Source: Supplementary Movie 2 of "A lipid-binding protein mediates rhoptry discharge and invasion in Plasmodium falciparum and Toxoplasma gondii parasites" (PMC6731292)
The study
The authors remove RASP2, a protein at the tip of the rhoptries (secretory organelles), and test which steps of the parasite's cycle in host cells are affected. In P. falciparum, rapamycin given at the ring stage excises the floxed pfrasp2 gene (line iKO-PfRASP2-HA3); DMSO is the control.

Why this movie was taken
It compares egress from red blood cells with and without PfRASP2. Mature schizonts were held with Compound 2 to synchronise them, washed, and filmed live at 37 °C. The supplement's list says this file is the rapamycin-treated (PfRASP2-depleted) population, but the paper's text numbers its movies differently, so it could be the DMSO control. Single panel, transmitted light (DIC according to the methods), no fluorescent marker. The printed clock is relative time in seconds, from -93 to 235; what zero marks is not stated. The methods give 5 s intervals, but 41 frames over this span average about 8 s. No scale bar.

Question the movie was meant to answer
Do the parasites leave their host red blood cells, and if so, when and in what manner?

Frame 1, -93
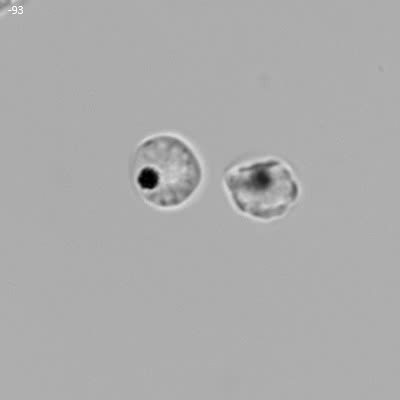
Two red blood cells each carry a late *P. falciparum* schizont, in which one parasite has divided into daughter merozoites inside a parasitophorous vacuole within the host cell. Each has a compact dark mass of haemozoin, the crystallised haem left from digested haemoglobin, which stays in the residual body when merozoites leave. Compound 2 blocks the parasite kinase PKG. From other work, washing it out lets PKG trigger exoneme discharge of the protease SUB1 (PMC3649973); the vacuole membrane then breaks, the host cytoskeleton is cut, and the red cell membrane ruptures, scattering the merozoites. Rhoptries are used mainly afterwards, in invasion, so this movie asks whether losing RASP2 at their tips also disturbs exit. Whether these parasites lack RASP2 or are controls is uncertain.

Neither cell has released merozoites: both outlines are closed, and the medium around them holds none, with only the edge of another cell showing at the border of the field. The first schizont is round, with its pigment at one side and a mottled interior that fits packed merozoites, though individual ones cannot be resolved. Its neighbour is angular and puckered, with blurred pigment that probably lies out of focus. It may be at a different stage or simply a deformed host cell; one frame cannot tell whether either has begun the final steps.

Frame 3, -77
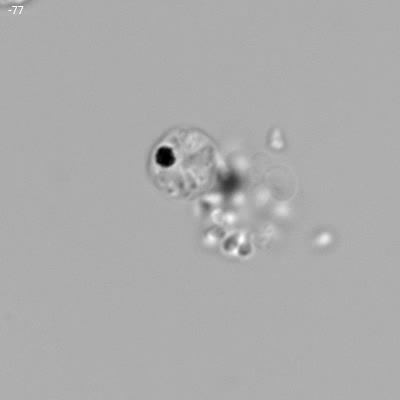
The puckered schizont has ruptured, and its merozoites have left the red cell within about 16 s. Seven seconds into the interval its merozoites stood out individually around the pigment, with a few already outside on the side away from it. By -77 the closed cell is gone, leaving a loose, partly clumped group with a few merozoites thrown farther out. The puckering seen earlier need not mean a membrane already failing: in other work, mature schizonts pass through shape changes lasting minutes as the host cytoplasm shrinks around the vacuole (PMC3564835), and in the paper's other egress movie a puckered schizont rounded up and burst only about a minute later. The blurred pigment, probably in the residual body, now lies against the first schizont, having moved about two thirds of a red cell's width. Faint empty rings where the cell stood may be remnants of host membrane, which generally vesiculates at egress (PMC5500368).

Such speed fits stored tension in a red cell membrane whose cytoskeleton has been cut, as other work describes. If these parasites lack RASP2, this exit did not need it.

The first schizont still holds its merozoites, but its bright rim has gone and separate bodies begin to show inside. Its pigment stays sharp, so a focus shift is a poor explanation; the host cell is probably leaking haemoglobin. In other work the red cell membrane becomes porous seconds before it breaks (PMC5500368).

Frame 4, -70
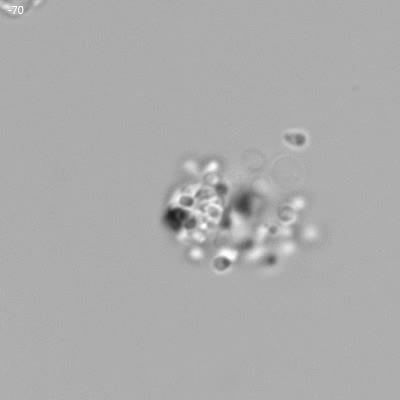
The first schizont has now ruptured too, releasing its merozoites within 7 s of standing closed beside its neighbour. Its smooth outline is gone; separate merozoites crowd around the pigment, with several already outside the cluster. This supports reading the faded rim at -77 as a host cell already leaking before it burst. The two openings fall only about 9 to 23 s apart. Release from Compound 2 synchronises egress only to within minutes (standard deviation about 3 min in control parasites, PMC5500368), so such closeness could be chance, or a nudge from the neighbour, whose residual body came to lie against this cell just beforehand.

The pigment has shifted by nearly a cell's width, much farther than the neighbour's, so the residual body was probably carried by recoil as the membrane opened. In other work, the ruptured red cell membrane curls outward and buckles, driving merozoites apart (PMC11731718); that curling is not resolved here. Many merozoites remain bunched, perhaps held by membrane remnants or simply not yet dispersed.

One isolated merozoite, now in focus, shows an intact pear shape, its narrow end probably apical, where the rhoptries sit. Both schizonts have therefore exited rapidly, whichever population this is.

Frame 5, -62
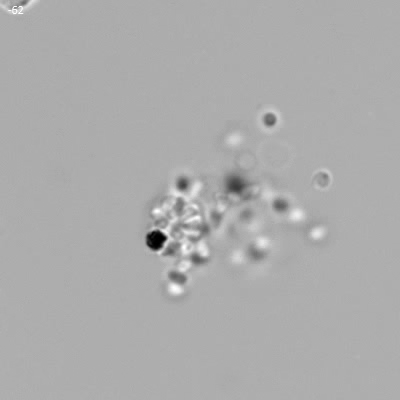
The burst is giving way to slower dispersal. The neighbour's merozoites, out longer, have spread into a looser scatter with clear medium between many of them. Those of the first schizont mostly remain bunched against their pigment, several lying side by side as elongated bodies, with only a few at the fringe. They may still be held by membrane remnants, or by adhesion to one another; a faint curved edge on the side facing the neighbour hints at the former, but no membrane is clearly resolved.

The first schizont's haemozoin is now a sharp, compact ball at the cluster's margin, as expected of crystals left behind in the residual body. It moved away from the neighbour's pigment, so shared fluid drift cannot explain all its movement; continued recoil or unpacking of the cluster probably contributes. The faint rings keep their shape as they drift, consistent with resealed membrane vesicles. Free merozoites could simply be carried by fluid, so their spread is not evidence of motility.

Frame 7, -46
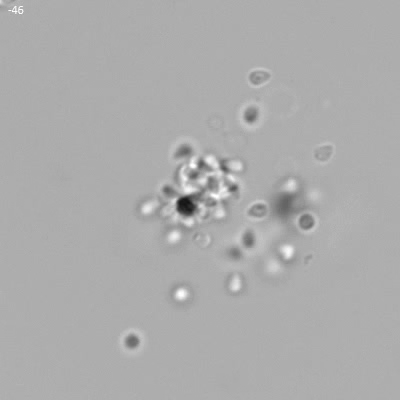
The first schizont's merozoites are now held together mainly by contacts within the group. More than 20 s after rupture most remain bunched, but those at the edge splay outward like petals with their outer ends free. That argues against a closed membrane around them and favours a shared anchor, perhaps the residual body or membrane remnants, or simple adhesion between merozoites. A few more lie free around the cluster, some clearly pear-shaped.

The haemozoin has swung back toward the neighbour while the cluster shifted and probably turned, so its earlier outward movement need not have been continued recoil, as I suggested; tumbling is enough.

The neighbour's residual pigment has moved away from the cluster and blurred, probably changing depth, while the faint rings drift a different way. The two exits are thus separating, and fluid movement could account for this. Egress is complete, but full dispersal is lagging. Lagging dispersal is a known egress defect: parasites lacking the vacuole protein SERA5 stay clustered in ruptured membranes for minutes (PMC5500368). A few cells in a movie of uncertain label cannot tie the delay here to RASP2.

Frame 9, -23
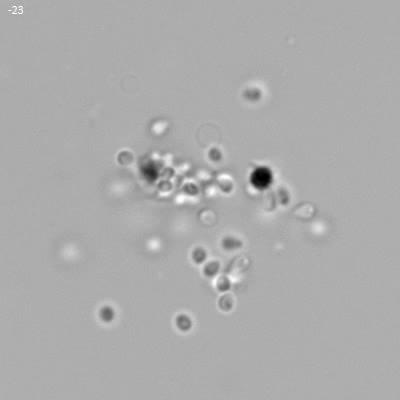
Dispersal is continuing slowly as the first schizont's cluster comes apart. Seven seconds into the interval, its merozoites were pulling away individually on the side away from the pigment; by -23 the remaining group has stretched into a loose file with haemozoin at one end. Merozoites so far from the residual body are unlikely to be anchored directly to it, so I now favour contacts between merozoites or an unseen strand of membrane. Farther off, several merozoites form a short row, which fits either link, though chance alignment is possible.

The neighbour's haemozoin has come back into focus as a compact ball with a few merozoites beside it, so its residual body remains intact. Both pigments have latterly drifted the same way, and the gap between them has partly narrowed: the separation I described was not sustained, and fluid flow probably dominates.

No red cell is in view to invade, so these frames do not test rhoptry function.

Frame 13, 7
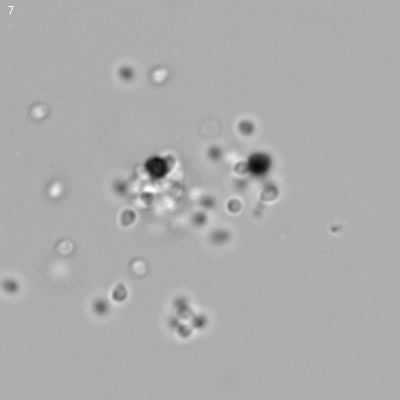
Dispersal now depends on which contacts hold. Over these 30 s the distant row of merozoites folded into a knot, opened into a short chain and bunched again, while moving farther from both pigments and apparently losing a few members. Chance alignment is therefore unlikely. With no haemozoin among them, they are probably joined by merozoite-to-merozoite adhesion or an unresolved strand of membrane.

The first schizont's file has broken up: its outer merozoites separated, while the rest form a compact group beside the pigment nearly 80 s after rupture. My doubt about anchoring to the residual body therefore does not cover this core. Merozoites also still gather at the neighbour's pigment.

Both pigments barely moved while free merozoites spread widely, so uniform flow cannot explain the scatter. Brownian motion of such small cells probably can, without motility. A faint ring persists, consistent with a resealed vesicle. Clock zero passed without a new rupture, so it does not mark either exit.

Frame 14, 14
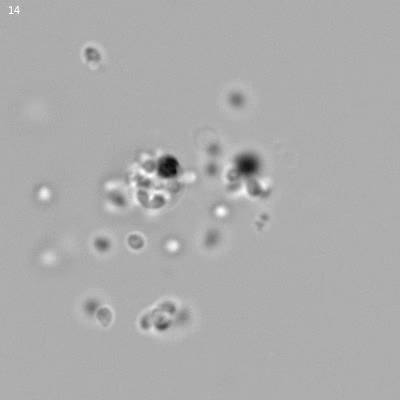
Merozoite release is still incomplete at the level of contacts: groups that remain joined tumble as units while loose merozoites diffuse away. At the first schizont's residual body, the haemozoin has swung round relative to its merozoites, which now come into focus as separate, partly overlapping bodies. The group is therefore an open cluster turning with its pigment, more than 80 s after rupture. A very faint arc beyond its edge may be membrane remnant, but it is too weak to settle what holds the core.

The distant knot rearranged its members yet stayed together as it drifted, which favours flexible links, such as adhesion at small contact patches, over a rigid bond.

The two pigments moved toward each other by nearly a merozoite's width each, so the shared flow I favoured earlier cannot explain this step; independent tumbling probably does. Several merozoites still sit against the neighbour's pigment. Nothing here indicates active motility or a RASP2 effect.

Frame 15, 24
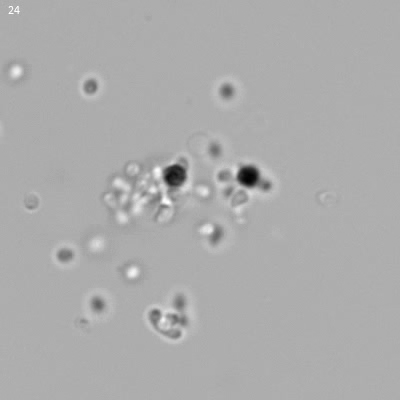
Both residual bodies keep their merozoites while the groups turn and open. At the neighbour's haemozoin, now in focus, merozoites that were packed on one side stand around it, some with clear medium between them and the crystal, yet about as many are there as before. The first schizont's group has spread, its outer merozoites standing apart on the side away from the pigment, while one still touches the crystal. Many of these now look bright because they lie at a different depth, so the spreading may come from the group turning rather than from contacts breaking.

The distant knot has opened into a curved chain again without scattering, further support for flexible adhesion or a thin, unseen tether.

Both pigments shifted mainly the same way, so shared flow contributes again alongside the tumbling I stressed at 14. Faint empty rings, probably membrane vesicles, persist. Nothing here requires active motility, and a RASP2 effect remains untested.

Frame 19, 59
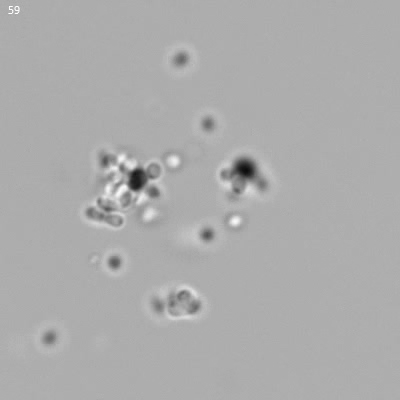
Free merozoites keep thinning out, while the attached ones are held durably. The first schizont's group is still packed against its haemozoin about 130 s after rupture, and the neighbour's residual body, now blurred by a change in depth, still carries about three merozoites.

The first group turns repeatedly. Its merozoites surround the crystal, gather on one side, then appear on both, while two elongated ones at the edge come to lie end to end. That pairing suggests contact at the poles, though chance overlap is possible.

The distant chain closed into a knot, opened into a rosette of about six and bunched again without clearly losing members, so its links tolerate rearrangement. The pigments moved apart, mostly because the first group drifted away, so uniform flow does not explain it. Nothing requires motility. Such retention is not inevitable: in the paper's other egress movie, a schizont shed most merozoites from around its crystal within about a minute of opening. With two schizonts in each movie and uncertain labels, the difference cannot be assigned to RASP2.

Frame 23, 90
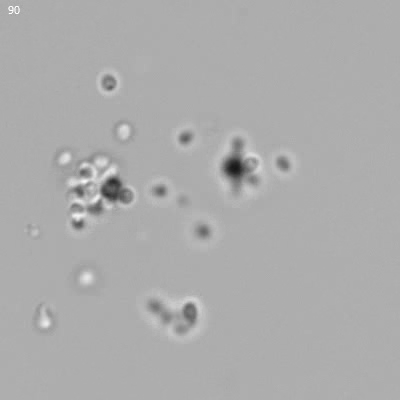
Merozoites that remain attached are still being held, about 160 s after rupture, by contacts that pivot more readily than they break. The end-to-end pair at the edge of the first schizont's group turned through depth for at least 17 s without parting, and briefly showed a narrow waist between two broad ends. That makes chance overlap unlikely and suggests joining at the narrow, probably apical, poles, although nothing here labels either pole. By 90 I can no longer identify the pair, so it has either separated or rotated within the group.

The neighbour's residual body keeps a few merozoites circling its haemozoin, while another stands clear of it and may have detached. The distant group closed into a knot and reopened as a chain, again without scattering.

Both pigments drifted the same way, the first farther, consistent with shared flow plus independent movement. Free merozoites wander in depth and direction as passive cells would. One blurred, pear-like outline could be a single merozoite or two overlapping ones, so it says little about shape after egress. RASP2's role remains untested here.

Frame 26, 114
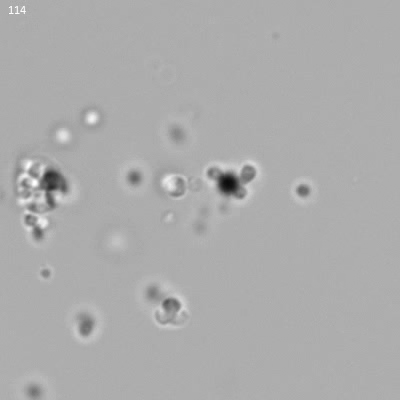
The attached merozoites still resist dispersal more than three minutes after rupture, while their groups move apart. The end-to-end pair I could not follow at 90 probably had only rotated: nine seconds later, a similar pair swung clear of the first schizont's group, two elongated bodies joined at a narrow waist. By 114 that group is packed against its haemozoin again, with a short tail of merozoites. The neighbour's residual body still carries three, and the distant group closed, opened and closed again.

The first group drifted away by about five merozoite widths while the neighbour's pigment moved far less. Depth-dependent flow could explain this. The neighbour is unlikely to be firmly stuck to the glass, because its crystal still jumped by more than a merozoite's width in the last 7 s.

The pear-like outline at 90 resolved into two lobes as it turned, so it was probably an overlapping pair, though a second cell may have joined. Nothing here requires motility.

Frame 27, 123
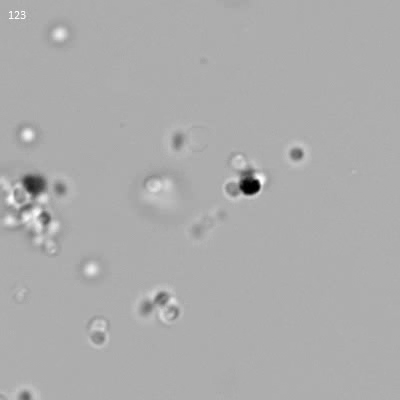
The merozoites are still held in small flexible groups, and these keep turning and unfolding rather than breaking up. The first schizont's group, packed beside its haemozoin at 114, now trails from the crystal as a loose, irregular file, much as it did at -23. The file may have opened or swung into view, and because the group is now partly out of the field, losses from it cannot be counted. The small group farthest from both pigments unfolded from a compact trefoil into a bent chain, and a blurred elongated body near it came into focus as two merozoites in contact.

The neighbour's residual body still carries about three merozoites, but its haemozoin rose or sank into focus and moved more than a merozoite's width, away from the first group, further evidence that it is not stuck to the glass. The two pigments moved in opposite directions by similar distances, so uniform flow cannot account for it; tumbling plus local currents probably can.

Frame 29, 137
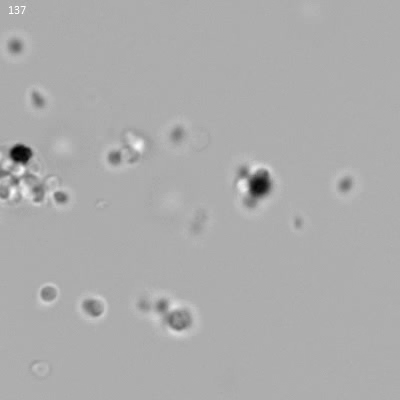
Linked merozoites continue to reconfigure without dispersing, nearly 3.5 min after rupture. A blurred group between the two pigments came into focus as a row of three merozoites, then bent into a cluster spanning several depths, so it too has flexible links and no haemozoin. The first schizont's trailing file has gathered beside its crystal with two merozoites at its fringe, so turning or folding, rather than break-up, probably explains the file. The neighbour's residual body keeps at least three.

One merozoite has stayed beside a faint ring while the ring shifted around it and others drifted past. This suggests adhesion to a resealed membrane vesicle, making membrane remnants a plausible tether here, though it does not show that they hold the larger groups.

Beyond the neighbour, a lone merozoite moved about two widths one way, then, if it is the same cell, about four widths in another direction within 7 s. Brownian motion with local flow can account for that without directed motility.

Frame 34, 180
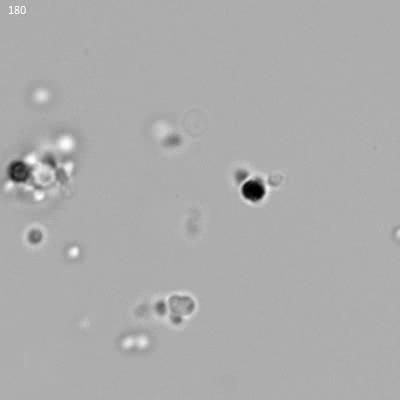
Passive dispersal is still competing with durable contacts about 250 s after rupture. The first schizont's group has turned back fully into view, with many merozoites packed beside the haemozoin, so its core was never shed. One merozoite at its edge may have detached, since one later appears just clear of the group, but a free merozoite nearby could equally have come into focus.

The linked trio between the pigments drifted as a unit to the first group's edge. Its blur suggests a different depth, so overlap is likelier than rejoining. The pair and larger group farthest away also stayed linked while tumbling. The neighbour's residual body went from three or four visible merozoites to two, though the opaque crystal could hide others.

The merozoite beside the faint ring remains there, but both barely moved, as did a faint two-lobed body nearby. Each may be stuck to the glass, which weakens my inference of adhesion to the vesicle. A lone merozoite wandered to the edge of the field, requiring no active motility.

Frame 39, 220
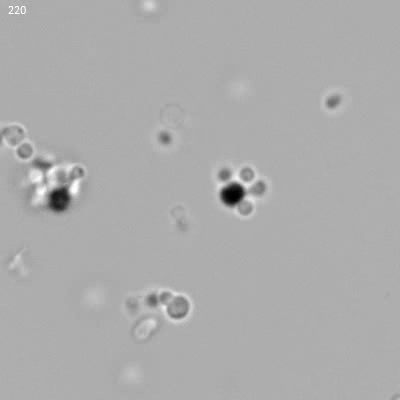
The attached merozoites still hold on almost five minutes after rupture, and the neighbour's residual body now shows how much rotation can hide. As it turned, its count went from two or three to four merozoites lying side by side around the haemozoin. The drop to two at 180 was therefore mostly concealment, though capture of a passing merozoite is possible.

The first schizont's group turned as a unit, swinging its crystal about a quarter turn. From 180 to 210 its merozoites lay like petals around a rounded body wider than one merozoite, with the crystal at its rim. Its return in several frames as the group turned makes a chance stack of merozoites less likely. It is probably residual body or a resealed vesicle, which favours a shared central anchor, though stacked merozoites could still mimic it.

A small linked group, probably the trio, moved clear of this group's edge, supporting overlap over rejoining. The distant pair tumbled without parting. Near the faint ring, one merozoite left while the other stayed and the ring pivoted beside it, so glass or vesicle adhesion remains unresolved. None of this requires motility or tests RASP2.

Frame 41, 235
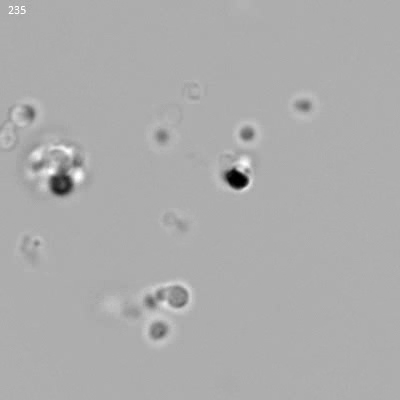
Attached merozoites are still pivoting rather than dispersing, just over five minutes after rupture. As the neighbour's residual body turned, its four visible merozoites became about two. Rotation can hide them, but a free merozoite appeared about five widths from the crystal within 8 s, so one may have detached or simply come into focus.

The first schizont's merozoites again arc around a rounded centre with haemozoin at its rim, strengthening the case for a shared anchor, residual body or vesicle. In the farthest group, small merozoites stay linked to a rounder, wider body, perhaps a vesicle, while their spacing changes. A faint ring swings around a stationary lobe, which fits a glass-attached particle holding a vesicle. A thin, changing filament may be flexible host membrane.

Both schizonts thus ruptured between -93 and -70, each within seconds, and then dispersed incompletely. If these parasites lack RASP2, exit does not require it; invasion was never tested.

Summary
Two red cells each held a mature *P. falciparum* schizont at -93, its merozoites packed with a haemozoin crystal. From other work, removing Compound 2 frees PKG, SUB1 is discharged, the vacuole breaks, the host cytoskeleton is cut and the red cell membrane bursts (PMC3649973, PMC8167364); none of these molecules is visible here. The puckered schizont was already releasing merozoites about 7 s later and its closed outline was gone by -77. The smooth one lost its bright rim by -77, probably as haemoglobin leaked out, and ruptured by -70. Each residual body kept its crystal. Dispersal was then slow: free merozoites wandered in ways that Brownian motion and local flow can explain, while others stayed grouped around the pigments or in small haemozoin-free clusters. These groups turned, folded and opened repeatedly. At 235, some five minutes after rupture, merozoites still sat beside both crystals. Rotation and changing depth made losses hard to count. Faint rings were probably resealed membrane vesicles.

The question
Yes: both schizonts left their red cells, by abrupt rupture, the first between -93 and -77 and the second between -77 and -70. Frame -93 shows both closed; -77 and -70 show the exits; -46 to 235 show incomplete dispersal. The movie answers clearly whether and when, and partly how, because membrane opening is undersampled at about 8 s per frame and vacuole breakdown is not resolved.

The treatment label remains uncertain. The file listed as Movie 1, the DMSO egress movie, is in fact a three-dimensional rendering, so the list is out of step with the files; if the egress pair follow in the listed order, this file is the DMSO control. The one other egress movie also shows two schizonts releasing their merozoites, one of them rounding up and losing its bright rim before it burst. So if one movie of the pair is the rapamycin population, and excision worked in its cells, PfRASP2 is dispensable for egress whichever one that is. Four cells cannot exclude a change in frequency or timing, and invasion was untested.

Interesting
Merozoites stayed clustered here far longer than in the other egress movie, where one schizont shed most of its merozoites within about a minute of opening. Here haemozoin-free groups also rearranged for minutes, and two elongated merozoites appeared joined at a narrow waist (59 to 99). Adhesion, membrane strands or incomplete separation could explain this; parasites lacking SERA5 or LCAT also disperse poorly (PMC5500368, PMC10325081). Persistence is fairly certain; the link, and any relation to treatment, is unknown. Count clusters in many coded DMSO and rapamycin schizonts, with red cell membrane, merozoite surface and apical labels.

Merozoites arced around a rounded centre with haemozoin at its rim (180 to 235), suggesting that a residual body or vesicle anchors them. Confidence is moderate, since stacked cells could mimic it. Three-dimensional imaging with membrane dye, or electron microscopy of freshly ruptured schizonts, would distinguish these.

The two schizonts opened only about 9 to 23 s apart, although Compound 2 release synchronises egress only to within minutes (PMC5500368). The first burst could have nudged the second, against which its residual body came to lie, or this could be chance. Confidence is low with one pair. Fast imaging of haemoglobin loss and membrane, comparing isolated with adjacent schizonts, would test this.

